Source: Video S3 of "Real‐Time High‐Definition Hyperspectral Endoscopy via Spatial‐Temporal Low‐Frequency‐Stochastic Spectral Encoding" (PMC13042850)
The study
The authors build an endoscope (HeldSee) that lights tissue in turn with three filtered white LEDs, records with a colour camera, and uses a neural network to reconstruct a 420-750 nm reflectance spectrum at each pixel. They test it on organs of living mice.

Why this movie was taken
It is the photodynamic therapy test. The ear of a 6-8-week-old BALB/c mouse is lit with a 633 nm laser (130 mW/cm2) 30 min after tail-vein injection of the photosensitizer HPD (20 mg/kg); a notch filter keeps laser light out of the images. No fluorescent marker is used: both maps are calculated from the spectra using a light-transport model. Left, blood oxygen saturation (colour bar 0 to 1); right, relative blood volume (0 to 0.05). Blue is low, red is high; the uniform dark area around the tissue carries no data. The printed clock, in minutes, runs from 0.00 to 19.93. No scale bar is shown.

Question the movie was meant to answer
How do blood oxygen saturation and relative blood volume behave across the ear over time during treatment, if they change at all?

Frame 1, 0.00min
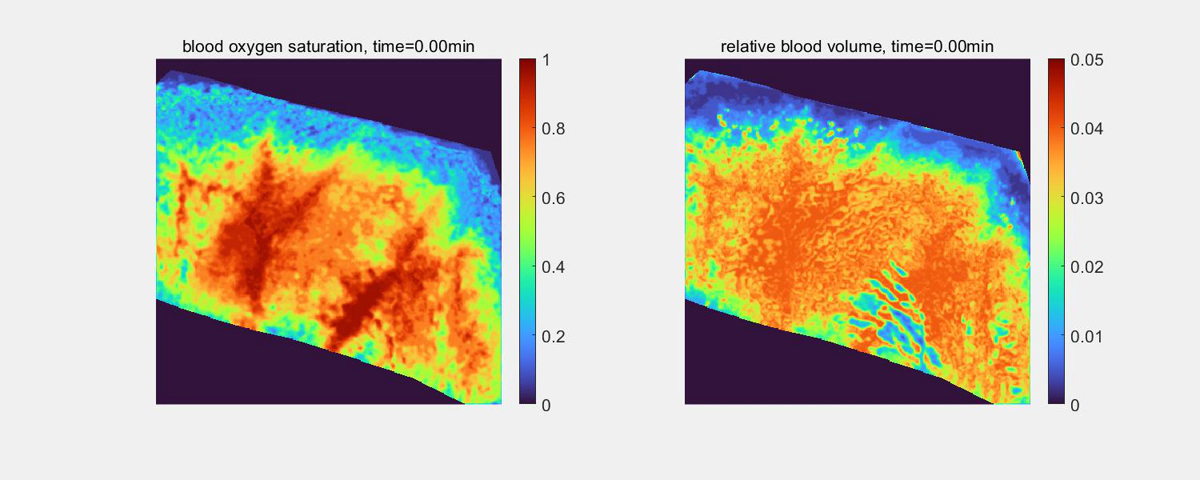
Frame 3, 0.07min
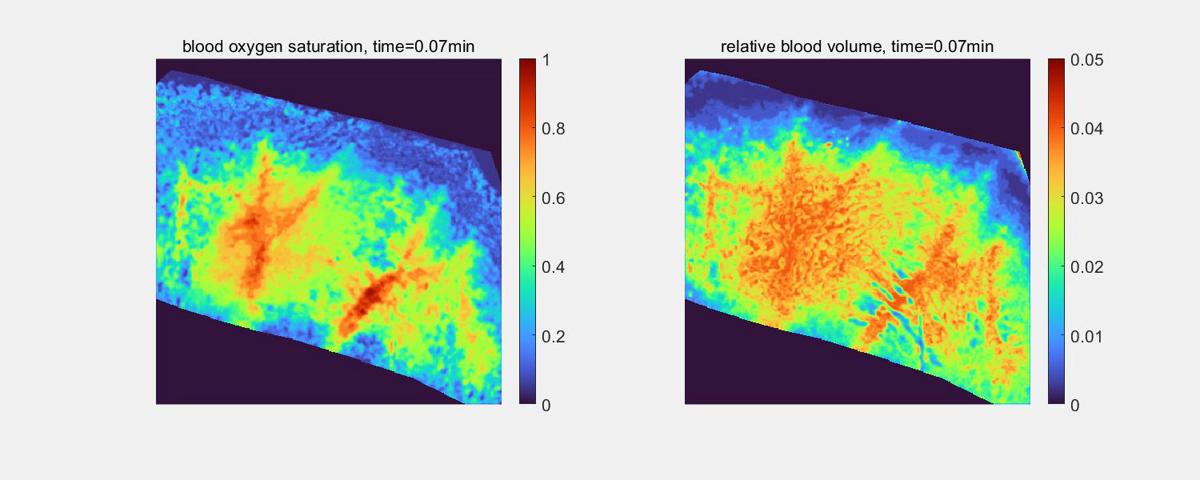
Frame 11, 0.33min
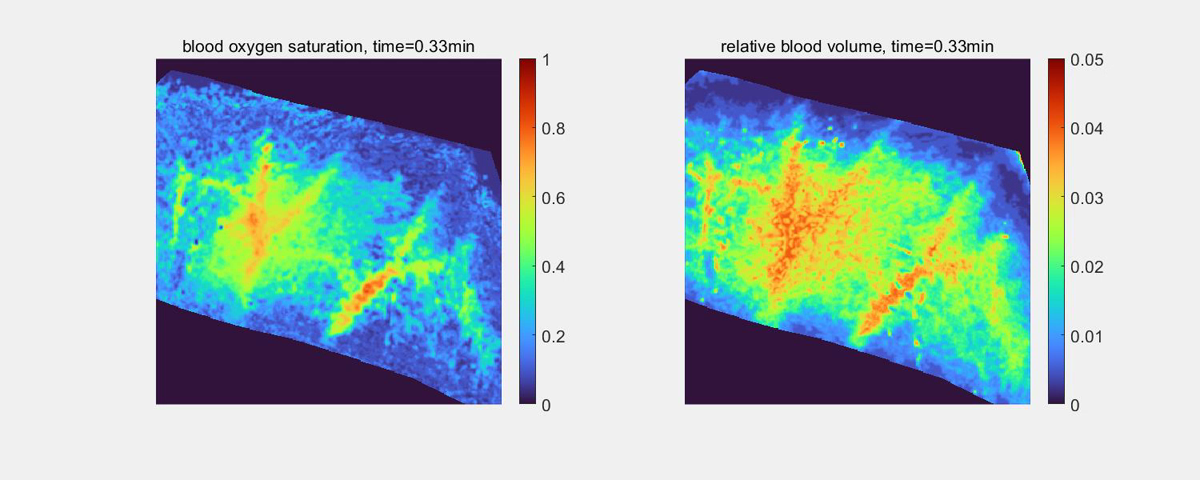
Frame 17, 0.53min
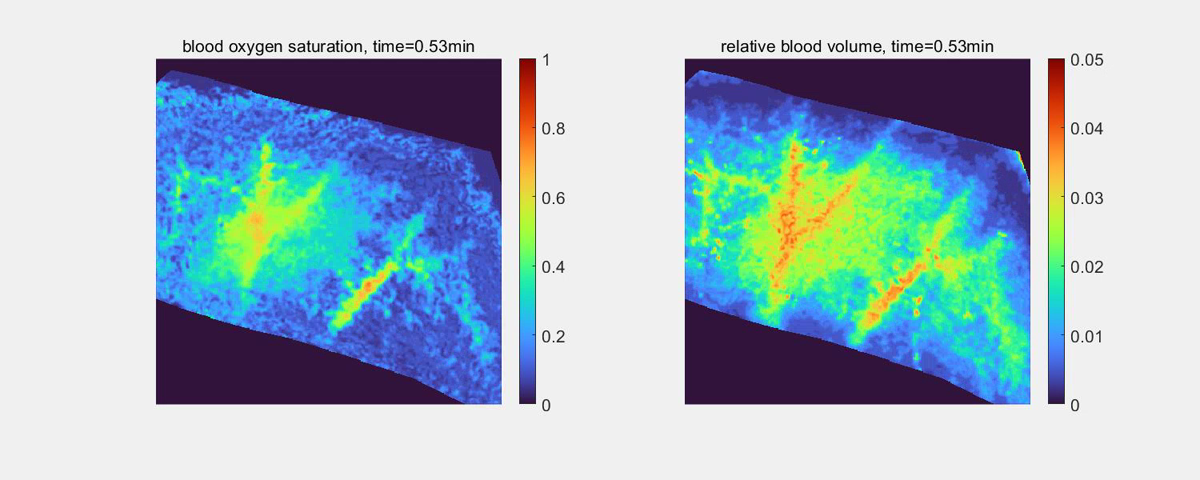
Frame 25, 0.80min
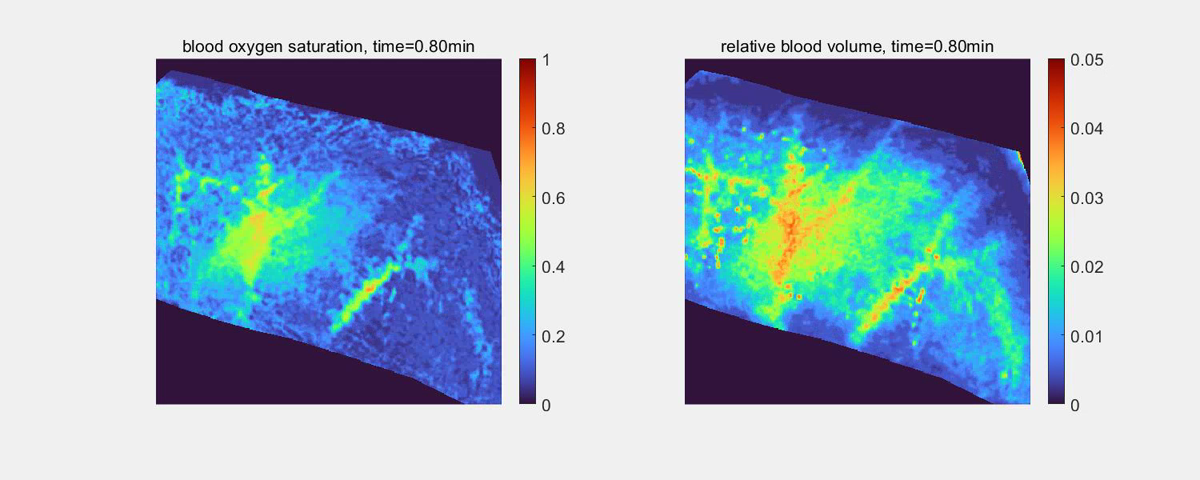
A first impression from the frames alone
Oxygen collapses within seconds, from the distal tissue back toward the trunks, before most of the blood leaves. Seen: between the trunks saturation drops from about 0.7-0.85 to 0.4-0.65 in four seconds, while blood volume falls much less (about 0.036-0.039 to 0.03-0.037). The oxygenated territory then shrinks toward the trunk axes, and by 1.07 min only the left core and a right-trunk remnant stay oxygenated. The far-edge vessel keeps blood at about 0.1 saturation. Known: excited porphyrin consumes oxygen, and tissue farthest from supply should run out first. Inference: consumption outruns delivery before vessels close. Stopped flow with trapped blood would also desaturate it. The first two-second step may be partly an illumination change, because the margin drops too, and the apparent volume ceiling near 0.041 could hide early blood loss.

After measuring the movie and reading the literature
Light-driven oxygen drop outpaces early blood loss
In one drug-treated mouse ear under laser light, apparent blood oxygen falls within seconds and faster than apparent blood volume, but only the first two to four seconds look like oxygen being used up in place; after that the two calculated readings fall together and cannot be told apart from loss of blood supply.

The cause cannot be proved here: there is no pre-laser baseline, no drug-free or light-only ear, no dark interval and no flow measurement, and neither other movie is an ear. Everything below is one ear.

What is seen is solid. Mean saturation falls from 0.59 to 0.39 in four seconds while blood volume falls from 0.029 to 0.024. Saturation reaches its half-fall first in 162 of 165 blocks of oxygenated tissue, and in 73 of 73 where the volume scale is not at its ceiling; in the low-blood margin only 23 of 35. Tissue farther from the trunks loses proportionally more: 80% of saturation remains on the trunks at four seconds, 56% in the farthest band. Blood volume follows the same order, and after allowing for starting values the distance effect is weak (-0.23 to -0.37).

If oxygen is consumed before blood leaves, oxyhaemoglobin should turn into deoxyhaemoglobin in place. In the first four seconds it does: apparent deoxyhaemoglobin rises in 154 of 165 blocks and in 61 of 73 unceilinged ones, with about a third to a half of lost oxyhaemoglobin reappearing. Saturation also falls at matched blood volume in 8 of 8 bins. Against this, the margin shows the rise in only 5 of 35 blocks, and the step could include a laser-on change. From then to 64 s the test fails: deoxyhaemoglobin rises in only 30 of 165 blocks and 4 of 73.

The later fall follows one convex saturation-volume curve across the ear (R2 0.80-0.90 to frame 25), which makes saturation fall first whatever the mechanism. Failing inflow would do this; the paper's clamped liver, without drug, shows both readings falling together. So would cross-talk: the ear is modelled as 5 mm thick, and in my approximate thin-ear model blood loss at fixed saturation reads as desaturation with nearly flat deoxyhaemoglobin. That model gives too little conversion for the first step.

So photochemical oxygen use is the likeliest reading of the first 2-4 seconds (inference, about 65%); its rule over the whole minute is not supported (about 20%).

The paper plots the averages in Fig. 6e,f, shows the contraction in Fig. 6d and invokes oxygen consumption, without describing the order or retreat. Seconds-scale, patchy loss under PDT light is already reported in tumours, with related results elsewhere. What remains is the two-phase split, and a caution that these maps are not independent.

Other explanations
1. Failing inflow/vasoconstriction leaving deoxygenated blood (about 50% as a major contributor after 4 s). FOR: oxy leaves while deoxy stays flat then falls; B falls soonest distally. In the paper's clamped liver, with no drug, sO2 and B also fall together within about 10-15 s (Fig. 5g,h; other organ and lookup). AGAINST: deoxy rise within 2 s is faster than resting metabolism suggests (inference).
2. Cross-talk between the fitted maps (about 50% that it shapes the 4-64 s pattern). FOR: single sO2(B) curve; core sO2 and B flicker at r=0.96 in the plateau (shuffle limit 0.09); ear modelled as 5 mm thick on black cloth, real mouse ear about 0.25 mm (established knowledge). In my approximate model a 0.25 mm ear at true sO2 0.8 losing blood from 0.20 to 0.06 reads sO2 0.95 to 0.45 with small, nearly flat deoxy. AGAINST: plateau coupling -0.04 in the mid zone, 0.29 in the margin; the first-step drop at matched B is not explained. Whether the authors scale spectra is not stated.
3. Illumination, filter or laser-on step between frames 1 and 2 (about 20%). FOR: no baseline; the margin steps once, 0.205 to 0.136, then stays near 0.12; the shift at matched B is similar in all 8 bins and mostly complete in 2 s. AGAINST: simple gain/red changes do not lower both readings.
4. Photosensitiser fluorescence bleaching (about 10%, inference): only about 0.5 J/cm2 in 4 s.
5. B ceiling makes the order (under 5%): 73 of 73 unceilinged blocks keep it. The ceiling does inflate conversion in the core.

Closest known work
Nearest: PMC12137135 (opened, keyword passages): photoacoustic tumour maps, sharp sO2 drop within seconds of PDT light attributed to oxygen consumption, heterogeneous in space, with light-only controls. Differs: tumour, BPD, 690 nm.
PMC13042850 (source, opened): same movie, mean curves and oxygen-consumption explanation.
PMC2150183 (opened, passages): Photofrin in RIF tumours; pO2 falls within the first minute, reverses when light stops, no significant light-only effect; model steady state within seconds and a smaller oxygenated radius round capillaries (about 100 um, not the whole-ear scale here).
PMC12946672 (opened, passages): hyperspectral sO2 maps in mouse skinfold vascular PDT; rapid fall at 100 mW/cm2, minimum near 300 s.
PMC2364783 (opened, passages): rat liver HbO/Hb/HbT during PDT; saturation falls to zero near the fibre, none with light only; consumption and shutdown both invoked.
PMC7961824 (title and opening only): mouse ear tumour vessels before/after PDT.
Left as new: the oxy/deoxy split into a 2-4 s step and a later shared decline, and the retreat across normal ear, both from one ear and coupled maps.

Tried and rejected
- B ceiling as cause of the order: rejected, 73 of 73 unceilinged blocks.
- Pure gain or red-band change: does not lower both readings in the model.
- Cross-talk as sole cause of the first step: the thin-ear model yields too little conversion, but the model is approximate; extinction values came from memory of a standard table.
- Absolute-intensity thin-ear fits pinned at table limits and were uninformative.
- Repeated frames: none. Motion: about 1 px early, too small for an ear-wide drop; about 7 px later.
- Distance effect purely from starting values: not entirely, a weak partial correlation remains.
- Against my reading: margin deoxy falls in 30 of 35 blocks in 4 s; unceilinged conversion is negative from frame 3 to 9 (median -33%; 27 of 73 rise).
- Videos S1, S2 as controls: wrong tissue. First decoding returned nothing, redone.

